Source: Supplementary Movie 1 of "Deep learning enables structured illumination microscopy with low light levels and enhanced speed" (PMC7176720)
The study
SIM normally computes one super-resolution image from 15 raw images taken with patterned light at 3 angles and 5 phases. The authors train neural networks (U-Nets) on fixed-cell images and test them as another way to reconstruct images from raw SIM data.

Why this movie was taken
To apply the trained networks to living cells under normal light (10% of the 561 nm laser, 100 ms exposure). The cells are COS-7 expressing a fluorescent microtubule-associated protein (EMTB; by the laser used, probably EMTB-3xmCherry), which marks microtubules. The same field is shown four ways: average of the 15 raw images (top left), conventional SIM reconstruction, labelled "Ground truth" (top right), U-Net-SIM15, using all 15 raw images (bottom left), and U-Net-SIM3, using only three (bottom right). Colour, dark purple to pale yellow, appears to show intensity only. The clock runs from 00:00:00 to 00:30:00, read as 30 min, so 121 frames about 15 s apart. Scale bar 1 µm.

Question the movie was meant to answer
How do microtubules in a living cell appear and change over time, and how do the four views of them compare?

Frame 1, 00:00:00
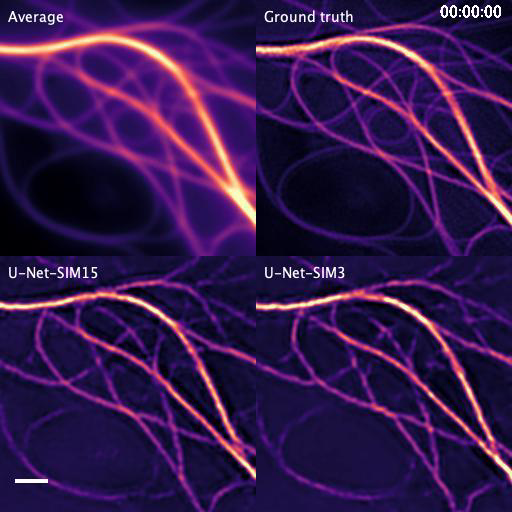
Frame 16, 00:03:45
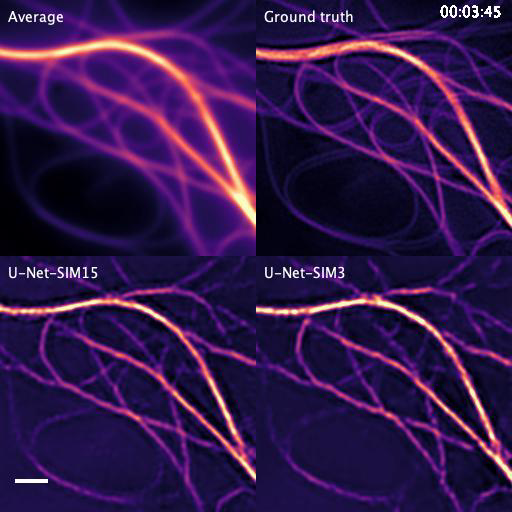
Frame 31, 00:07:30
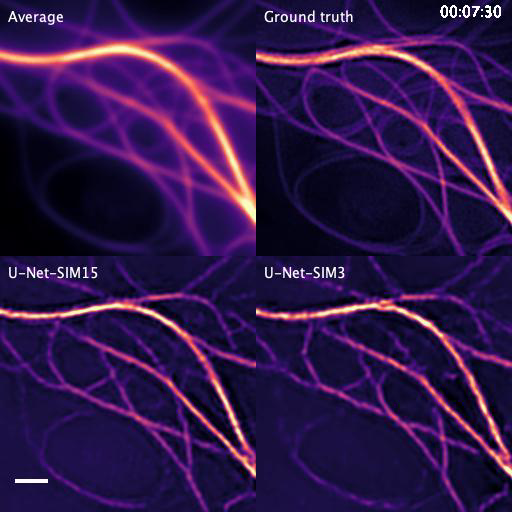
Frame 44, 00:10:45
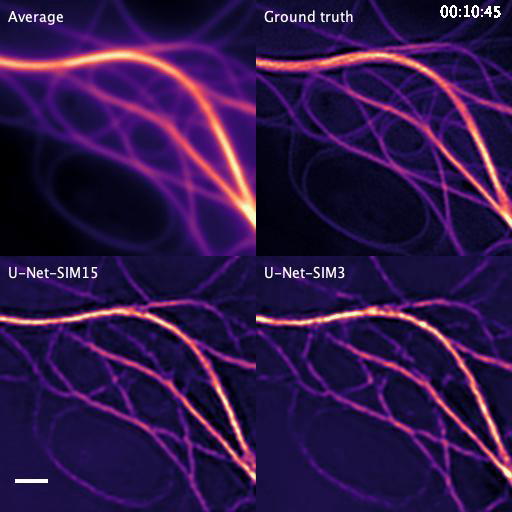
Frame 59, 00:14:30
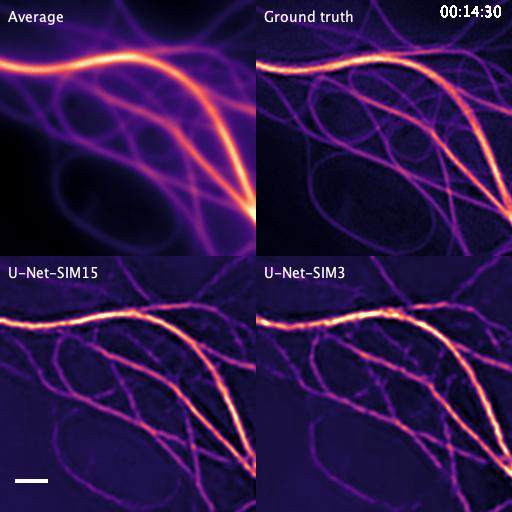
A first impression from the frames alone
Microtubule network keeps nearly all its filaments for 30 minutes with no clear growing or shrinking end. Seen: the two strands, crossings, large loop, mid-sized loop and small ring can be followed from first to last frame in the SIM view, and no advancing or retreating tip is clear. Known: in many interphase cells dynamic microtubules last about 5-10 minutes and ends cover micrometres per minute. Inference: this polymer is stabilised, by EMTB level, acetylation or bundling, or arrested by light exposure. Turnover inside bundles would be hidden, and the earlier notes say the same study's low-light movie rearranges quickly, so the label alone may not explain it.

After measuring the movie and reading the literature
Microtubules persist, but the 30-minute clock is doubtful
In the one cell shown, a bundled and looped microtubule network keeps its traceable filaments through all 121 frames, but the paper's figures contradict the movie clock, so this may cover only minutes, and long-lived microtubules are already known.

First the limit: the test that would settle the time claim, acquisition timestamps, cannot be run, and the text gives no frame interval for this movie. Cause was not tested either: there is no end marker, acetylation stain or expression measurement.

What is seen is real, in one cell. The two strands, their crossings, the large loop, the smaller loop and the small ring can be followed through all 121 frames. After non-rigid registration of this drifting 8 µm field, filament patterns correlate at 0.93 (SIM) and 0.96 (averaged raw images) across 20 frames and about 0.9 across 80. Along some 40 µm of filament only two single-frame gaps appear, both at one place on the far-left strand; 75 of 80 artificial gaps were found. Five apparent gains were also flagged, three at one moving strand and two unexplained. Short-lived filaments and ends inside bundles could still escape.

The same measurement finds change where change is visible. Movie 2, same label but less light, drops to 0.45 at 20 frames and has clear moving ends. Persistence therefore repeats in 0 of 2 other movies. With one cell per condition, light, expression and cell region cannot be separated.

The surprise depends on the clock. Movie 2 carries the same 15 s step, yet Fig. 3b's panels, labelled 1.5' apart, match its consecutive frames 1 to 5. Fig. 3c looks similar for Movie 3. Supplementary Fig. 6, at Movie 1's light settings, is plotted in seconds with points about 1.5 s apart. I infer a step of 1.5-2.5 s and a movie of 3-5 minutes, within the usual microtubule lifetime. Against this, hardware time makes exactly 1.5 s unlikely, a prime usually means minutes, and tip speeds are mixed: one retraction suits 1.5 s, one advance suits 15 s, and 60 automatic tracks are slow at either.

If the clock is right, the result is still a known kind. Long-lived microtubules that bend and move are described in cells, including COS-7, and high expression of the ensconsin fragment is reported to cause artefacts; the related purified domain bundles microtubules. Light arrest is weak because the network is static from the first frames.

Verdict: persistence over 121 frames in one cell, confirmed; 'stable for 30 minutes' and its cause, not established.

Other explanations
1. Clock right, polymer stabilised by high EMTB expression or bundling: ~22%. For: thick strands and loops; high expression of the ensconsin N-terminal fragment is reported to cause microtubule artefacts (PMC9998657); the related purified domain promotes assembly and bundles (PMC10908866). Against: dynamic in Movie 2 with the same label; expression unmeasured.
2. Clock right, natural long-lived subset: ~10%. For: stable microtubules are known around the COS-7 nucleus. Against: no marker, location in the cell unknown.
3. Light arrest at 10% laser: ~5%. For: the low-light cell is dynamic. Against: static already in frames 1-16; one cell per condition.
4. Ends hidden in bundles or undersampled: can coexist with any; at 15 s an end moving 10 µm/min jumps 2.5 µm per frame.
5. Reconstruction or registration artefact: <3%. The average view agrees; the mirror null and Movie 2 fail as they should.

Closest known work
PMC9998657 (opened in passages), nearest: stable microtubules are long-lived, named as perinuclear in COS-7, HeLa and U2OS, they move and bend without depolymerising, and high expression of the N-terminal ensconsin fragment causes artefacts. Same: long-lived, deforming microtubules, and the label caveat. Differs: a selective marker in U2OS and measured stability. Nothing clearly new is left here beyond one unmeasured cell.
PMC10908866 (opened in passages): purified MAP7 microtubule-binding domain promotes polymerisation and bundles microtubules; in vitro.
PMC7176720 (opened): source; reports the opposite behaviour in Movie 2.
PMC5778756 (abstract only): ensconsin/MAP7 stabilises interphase microtubules until mitotic entry.

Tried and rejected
Rigid drift correction alone was insufficient. Direct long-lag registration failed in Movie 1 at 40 and 80 frames (0.77, 0.41); chained registration gave 0.92-0.96 and 0.91-0.92, so that drop is displacement, not turnover. One of three block-average injected gaps was missed, so the test was rerun per frame with 80 injections. Bleaching per frame does not settle the clock. Tip speeds, by hand and automatic, do not settle it either.

